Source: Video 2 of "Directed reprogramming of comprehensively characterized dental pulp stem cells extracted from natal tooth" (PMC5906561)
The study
The authors isolate stem cells from the dental pulp of a human natal tooth, reprogramme them to induced pluripotent stem cells (hiPSC) with Sendai virus carrying POU5F1, SOX2, c-MYC and KLF4, and test the resulting clones. Adult skin fibroblasts and WI-38 embryonic lung fibroblasts are reprogrammed for comparison.

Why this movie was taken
It is part of the test of directed differentiation. hiPSC were plated as single cells, grown for about two more days, then put through a published protocol meant to yield cardiomyocytes (mesoderm), with CHIR99021 tested at 6 to 12 µM. The caption does not say which of the three hiPSC sources this clip shows, or which dose. The view is a single panel of transmitted light with no fluorescent marker; colour reports no molecule. Black bands above and below are not part of the sample. No clock or scale bar is visible, and the frame interval and day of culture are not given.

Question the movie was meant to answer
Does the cell cluster show any movement or change of shape during the clip, and if so, where and in what pattern over time?

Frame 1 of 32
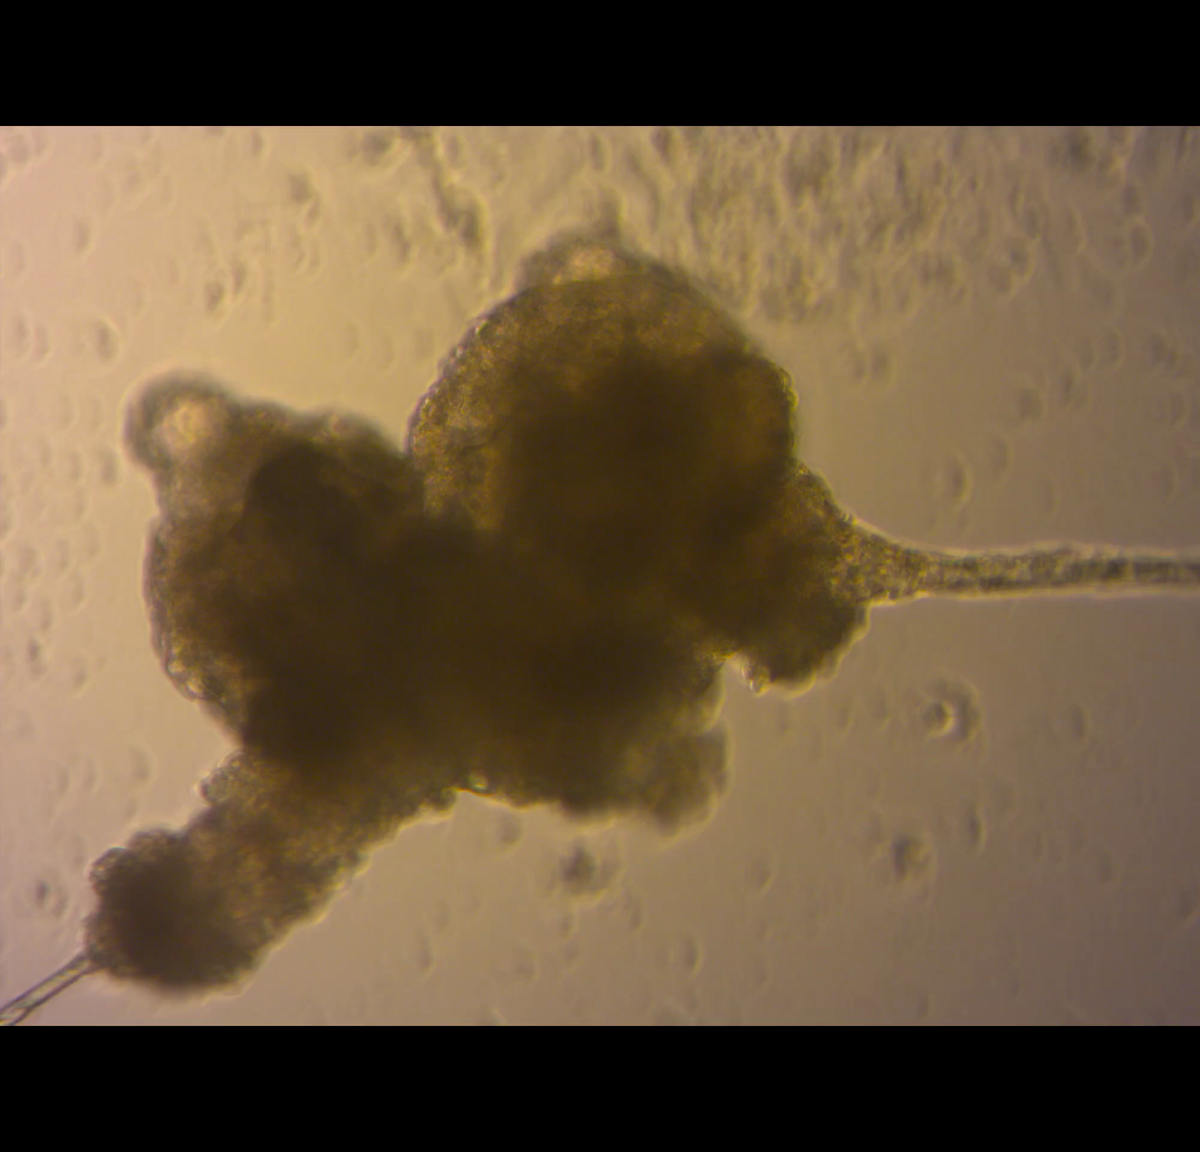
The hiPSC-derived cells have gathered into a thick, lobed, three-dimensional tissue, too dense at its core for light to pass, with granular margins where single rounded cells can be made out. A multicellular cord runs from one side and a much thinner strand from the tip of the opposite arm. Both look straight and taut, so the aggregate is probably suspended between distant attachments after the original cell sheet contracted and peeled away, leaving the scattered cells and debris around it. A small pale-centred lobe on one shoulder may be a fluid-filled vesicle.

In this kind of protocol, CHIR99021 inhibits GSK3, stabilising β-catenin and pushing pluripotent cells toward mesoderm, from which cardiomyocytes can arise. In other cultures such cardiomyocytes fire spontaneous action potentials; calcium entry triggers release from internal stores, and sarcomeres shorten. Gap junctions spread the excitation, so a whole patch twitches together, rhythmically, and pulls on passive neighbours.

The clip tests for that behaviour. A single frame cannot show whether the tissue is relaxed or contracted, and without a marker it cannot identify cardiomyocytes. The cord, strand and lobe edges should reveal any tug, with the surrounding debris as a fixed reference against stage drift.

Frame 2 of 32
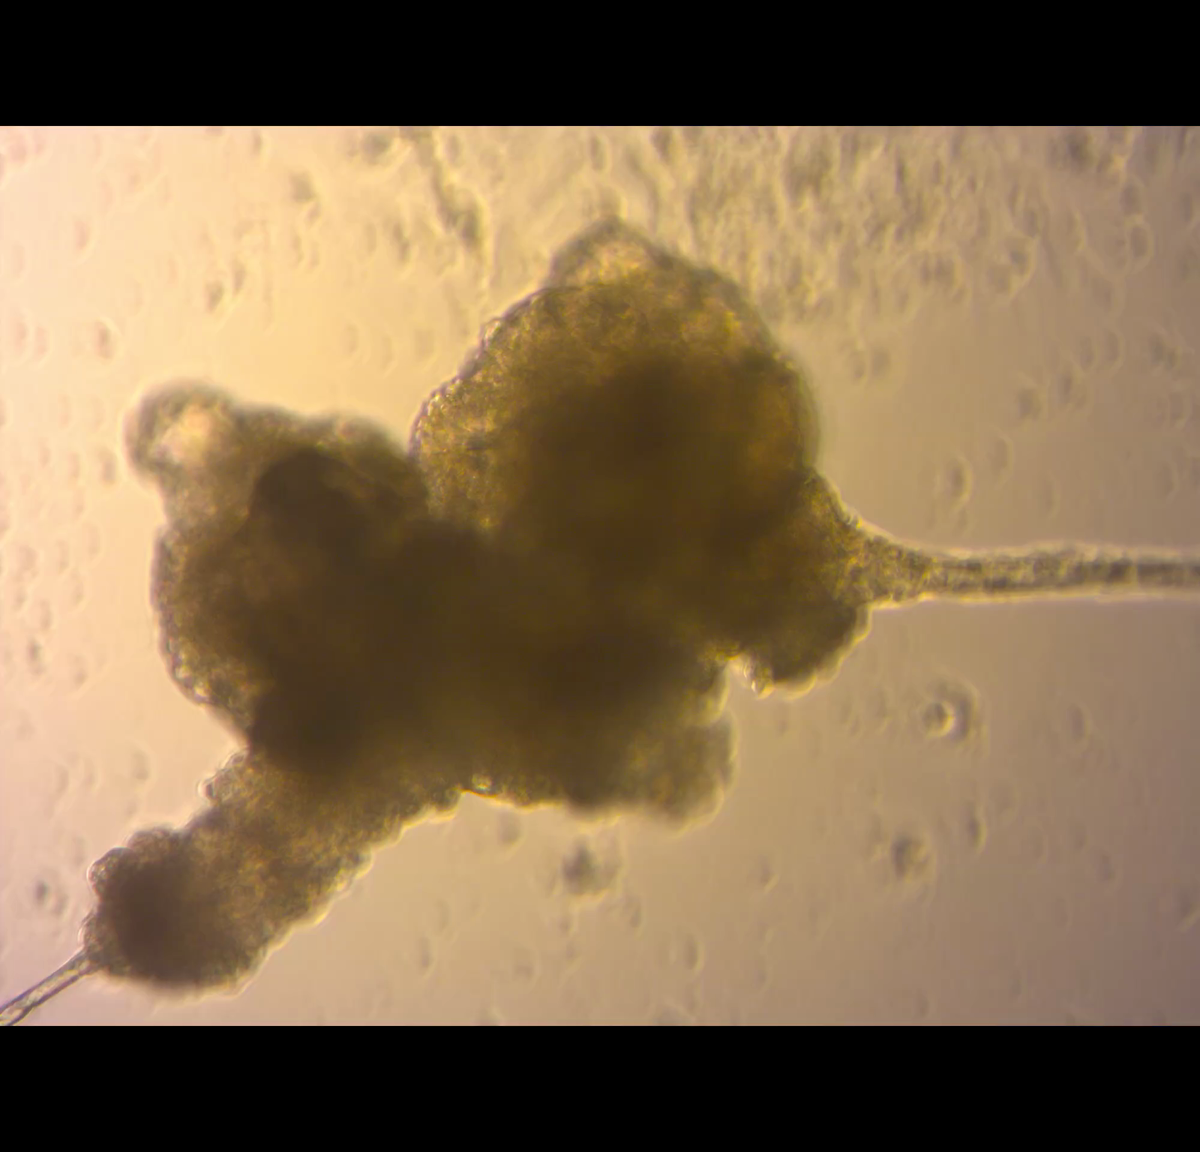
The large upper lobe swings toward the cord while its anchors move little, so force is probably being generated within the aggregate. Its crown shifts sideways by roughly a twentieth of the lobe's width and comes into sharper outline, and its flank above the cord bulges outward, turning from notched to smooth. The dense core tilts with the lobe and changes little otherwise, so the lobe seems to roll as much as bulge; the brighter, thinner look of the rim is largely exposure. At the same time the vesicle-bearing lobe sinks toward its base and the soft lower lobe rises, so tissue on both sides draws toward the core. The debris stays put, which rules out stage drift.

This convergence would fit a patch of coupled, contractile cells shortening in the dense core and dragging softer tissue with it, or the recoil as such a patch relaxes. The cord remains straight with its root shifting only slightly, so it probably acts as a tether about which the lobe pivots. One displacement cannot separate beating from a slow shift or a fluid nudge; a return to the first shape, and repetition, would favour cardiomyocytes.

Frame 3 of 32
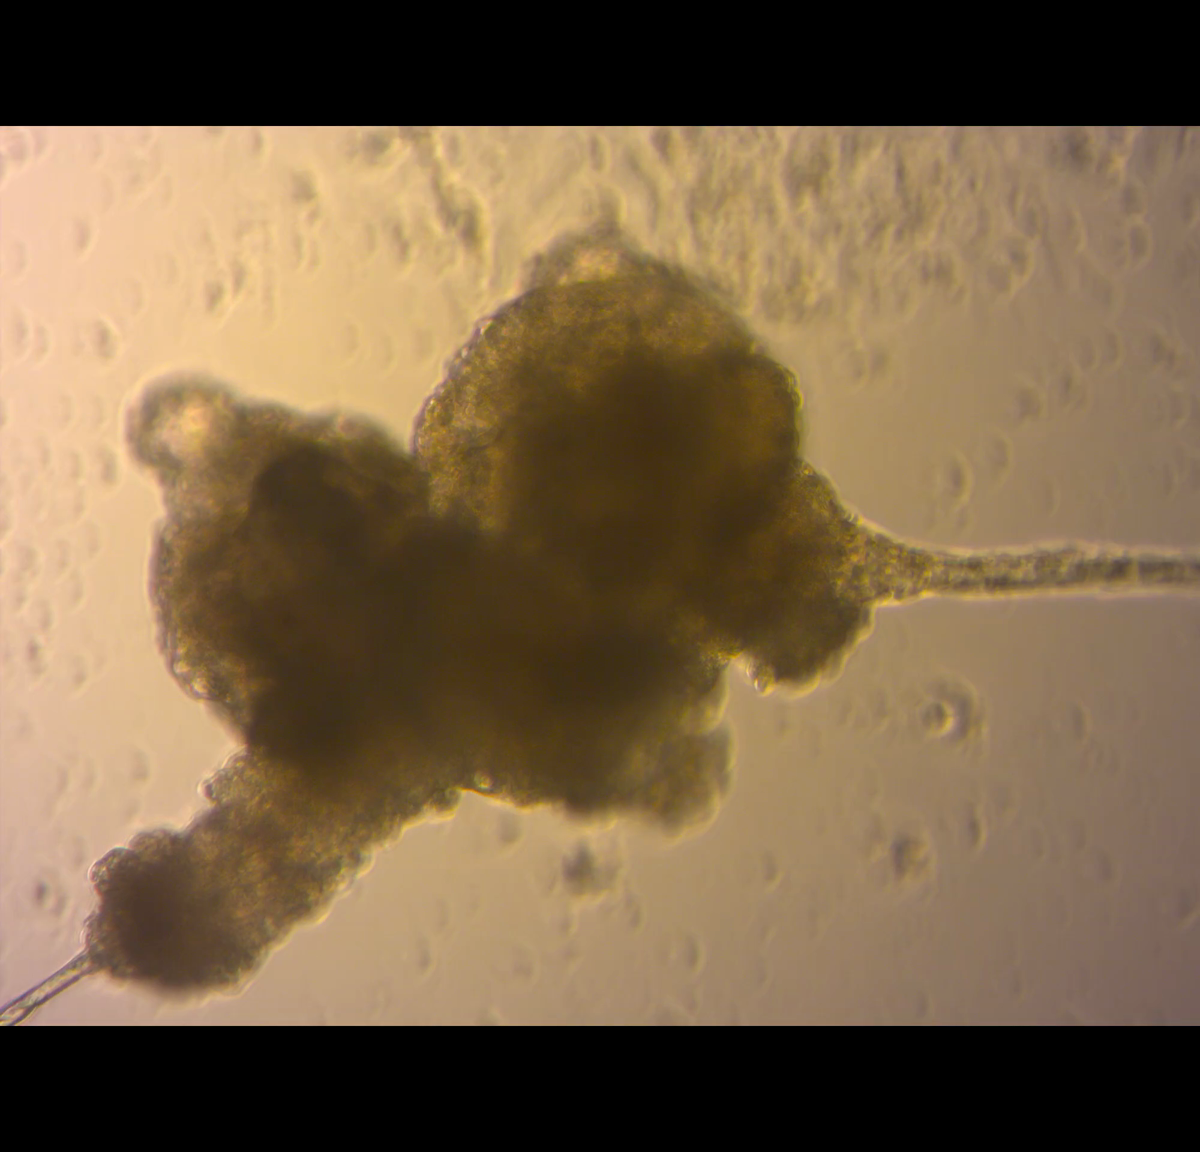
The large lobe has swung back, so the tissue has completed one out-and-back excursion, as expected if contractile cells shorten and then relax against an elastic aggregate. Its crown returns from the cord side by about a twentieth of the lobe's width, and its flank draws inward and regains the notch described at the start. The vesicle-bearing lobe lifts again and the lower lobe drops, so both reverse their earlier draw toward the core. They probably move because they are mechanically linked to the contracting region.

This reversal argues against growth or slow one-way remodelling. The cord, the far arm and its thin strand move far less, so the deformation stays concentrated in the lobes. Which position is the contracted one is still unclear: the bulge could be soft tissue displaced by a shortening patch, or the notch could mark the pull itself. A single fluid nudge with elastic recoil also remains possible; repeated cycles of the same shape would favour spontaneous beating.

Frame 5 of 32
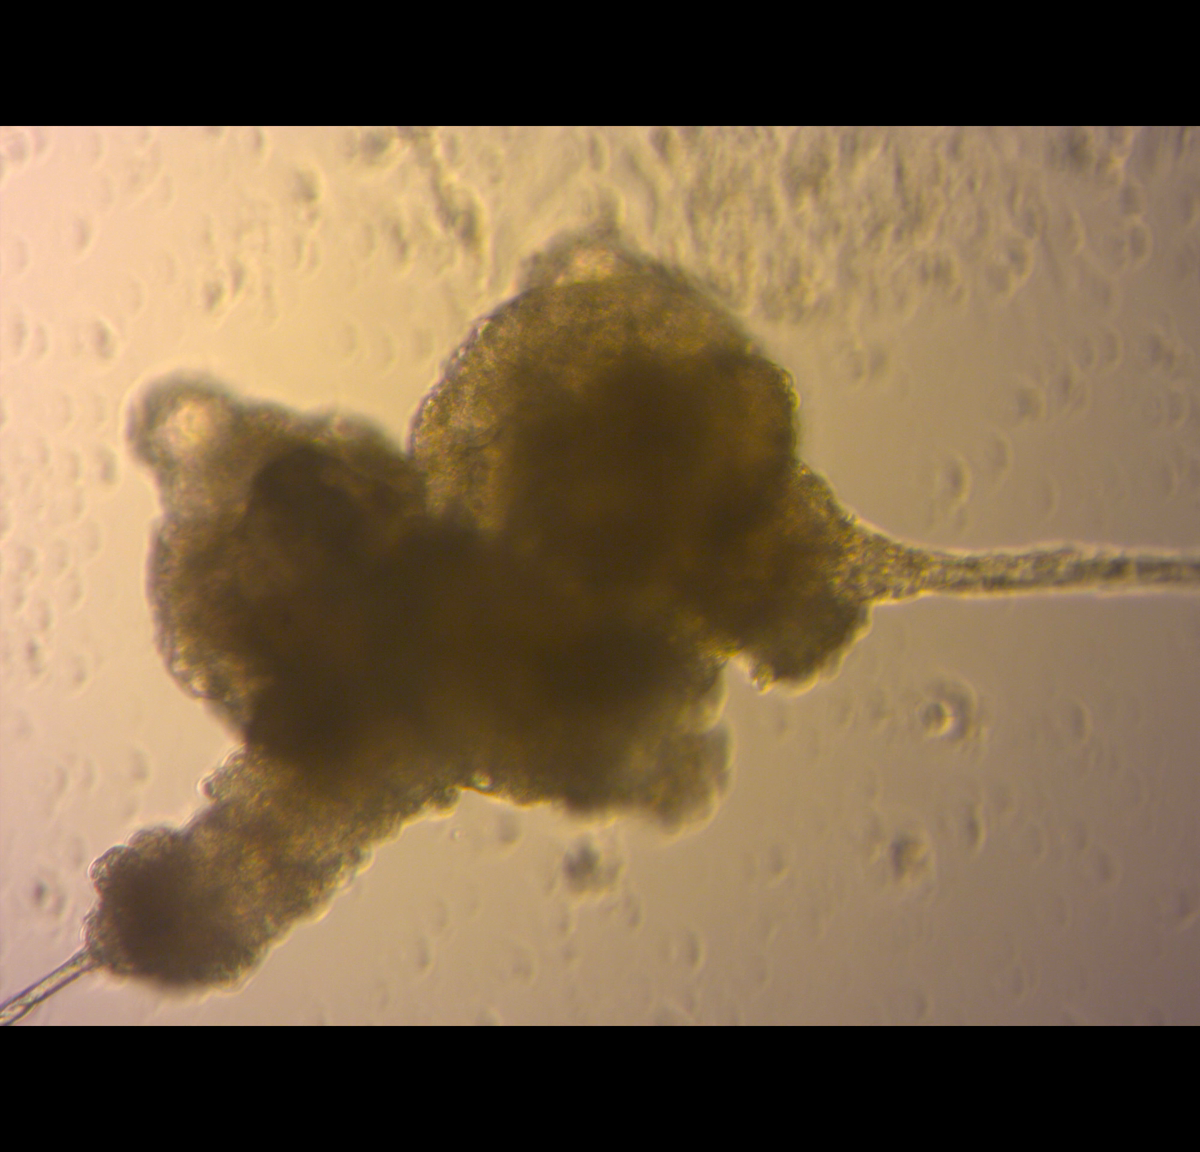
The tissue keeps its notched shape and shows no second large swing, but it is not completely quiet. It holds still through frame 4, then jolts slightly at frame 5: the upper lobes and the cord root shift together away from the cord by less than a hundredth of the large lobe's width, and the far arm and its strand lift by a similar amount. The debris hardly moves. Because the shift comes in one step after a still frame, it does not look like gradual viscoelastic settling. It could be a small sway of the suspended aggregate, or the start of a weak contraction that pulls on the arm.

The stillness at frames 3 and 4 makes the notched shape the more likely resting state and the bulge the active one, as expected if cardiomyocytes twitch briefly and then stay quiet until the next action potential. A single disturbance followed by recoil would look the same, so a second swing of the large lobe is still needed to support spontaneous beating.

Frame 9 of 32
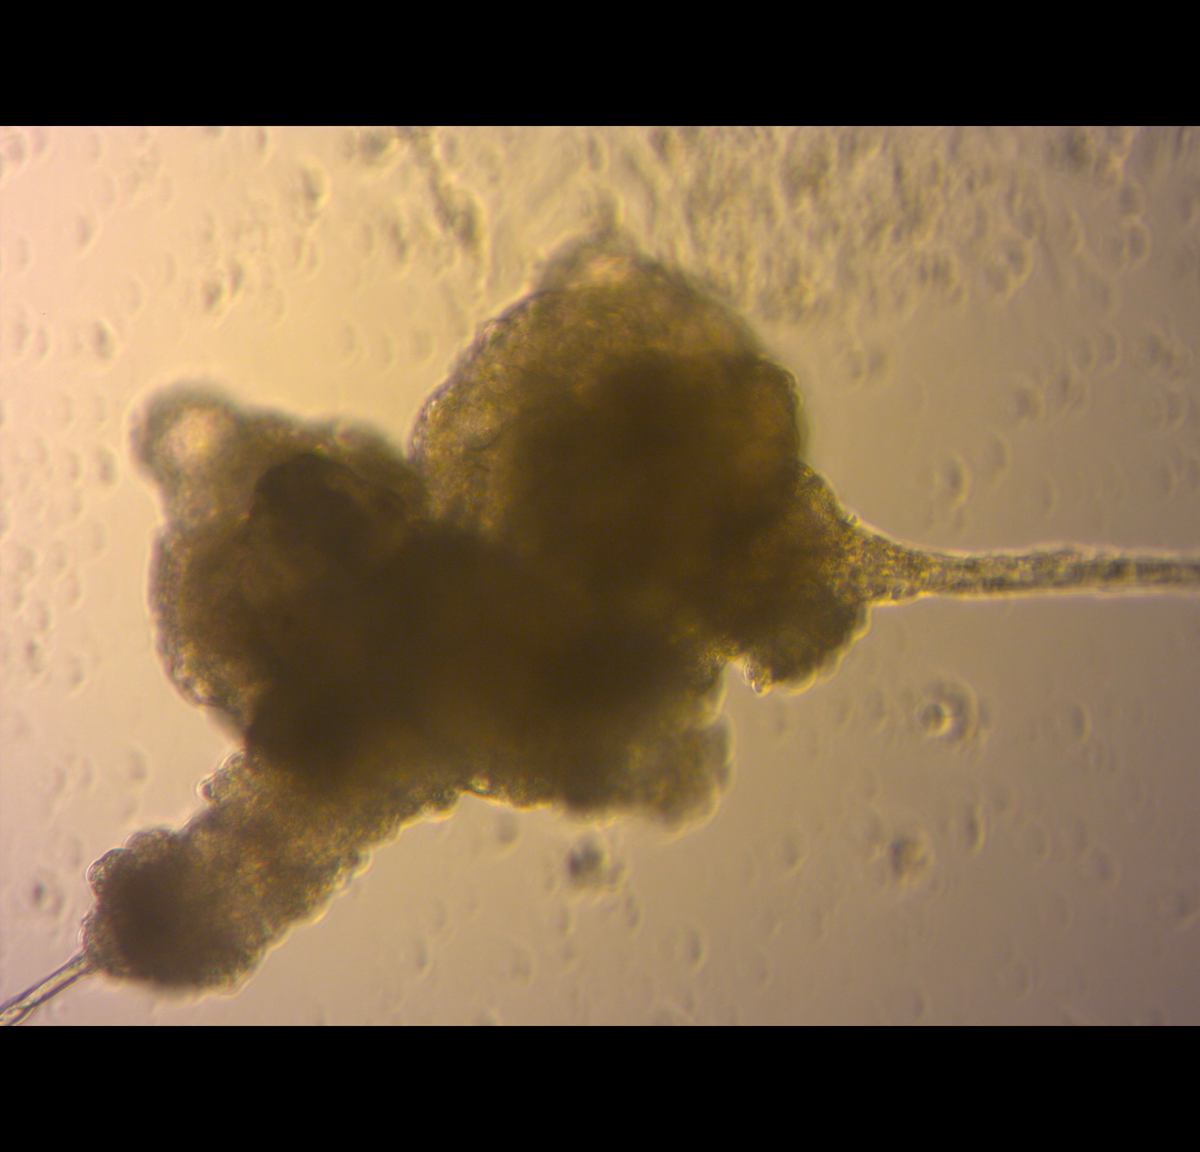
The aggregate moves twice in this interval: a small dip at frame 6 and a much larger excursion at frame 9. At frame 6 the vesicle-bearing lobe sinks slightly, the large lobe's crown settles and nudges toward the cord, and the far arm drops back from its lifted position; the lobes have recovered by frame 7. Together with the jolt at frame 5 this may be one weak contraction, or the tail of a brief one. Frames 7 and 8 are still.

At frame 9 the vesicle-bearing lobe sinks strongly toward its base, as far as in the first excursion. The large lobe's crown swings toward the cord by about half its first swing and settles toward the core, its flank edges outward with the notch still open, and the lower lobe rises. The cord and debris barely move, so the force again seems to arise inside the tissue, with cells probably shortening in the dense region between the lobes and drawing them toward it. The frame could lie on either flank of a twitch.

Recurrence after a still pause fits a contractile patch firing again and makes one nudge with slow recoil less likely. The cell type remains unproven without a marker.

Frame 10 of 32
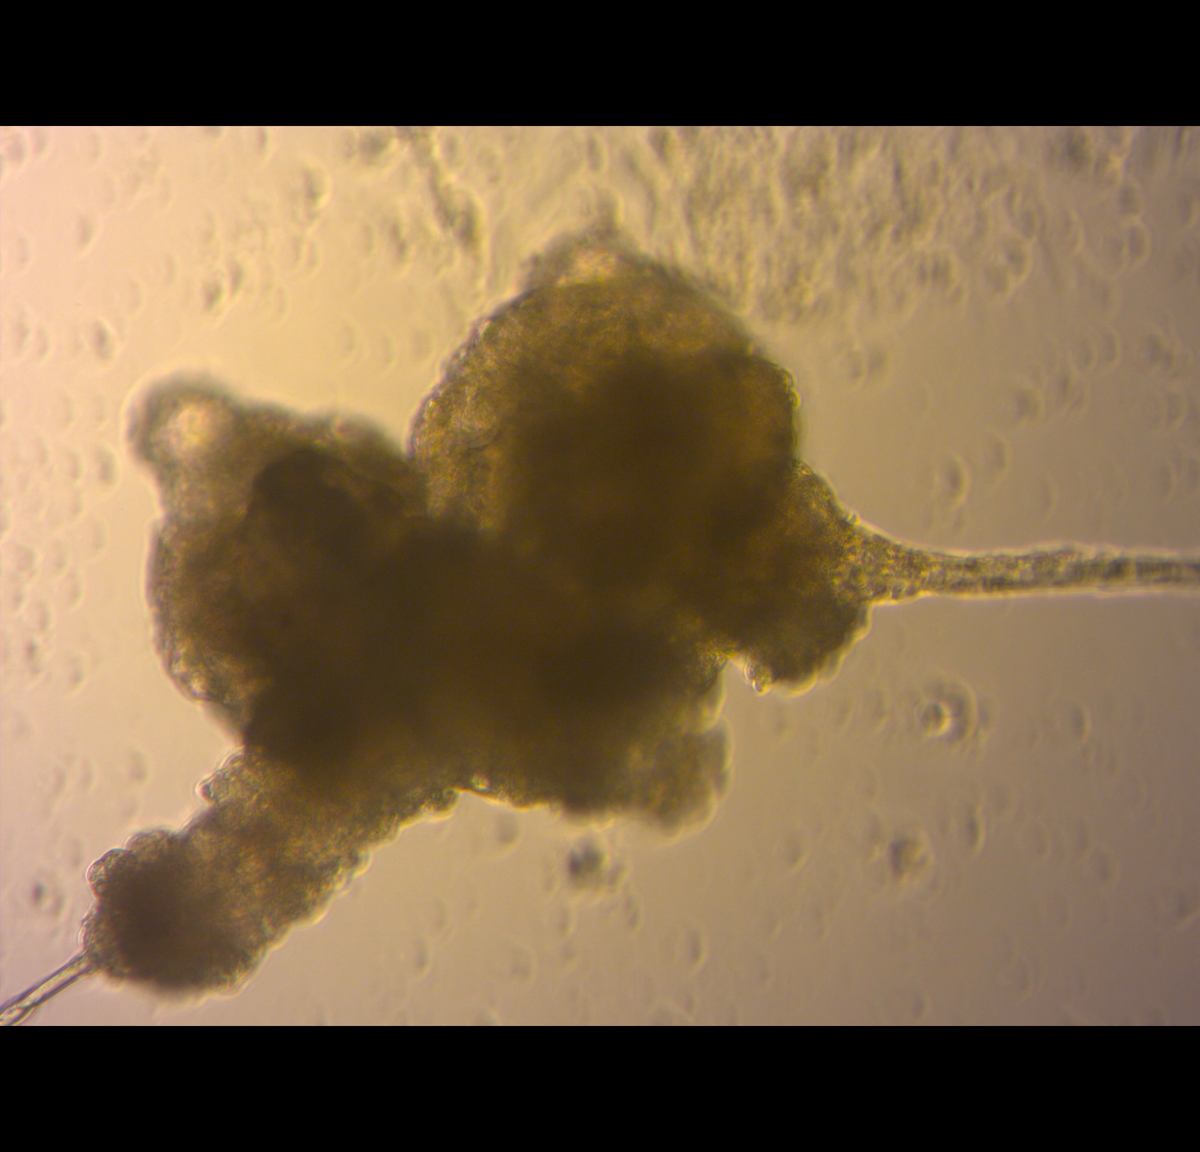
The aggregate relaxes, completing another out-and-back excursion. The vesicle-bearing lobe lifts back up and slightly outward, the crown of the large lobe swings back from the cord side and rises away from the dense core, the lower lobe drops again, and the flank above the cord draws in, restoring the notch. All the lobes recoil together, as expected if a shared contractile region between them drops its tension and the elastic tissue springs back. The cord, far arm and debris hold still.

The full smoothing of the notch was never sampled in this excursion. Frame 9 was either the top of a weaker contraction or one flank of a larger one whose peak fell between frames, so its smaller swing need not mean a smaller beat.

Repetition now favours spontaneous beating by coupled, probably cardiomyocyte-like cells over a single nudge, although two clear cycles and one weak dip cannot establish a regular rhythm and cell identity remains untested.

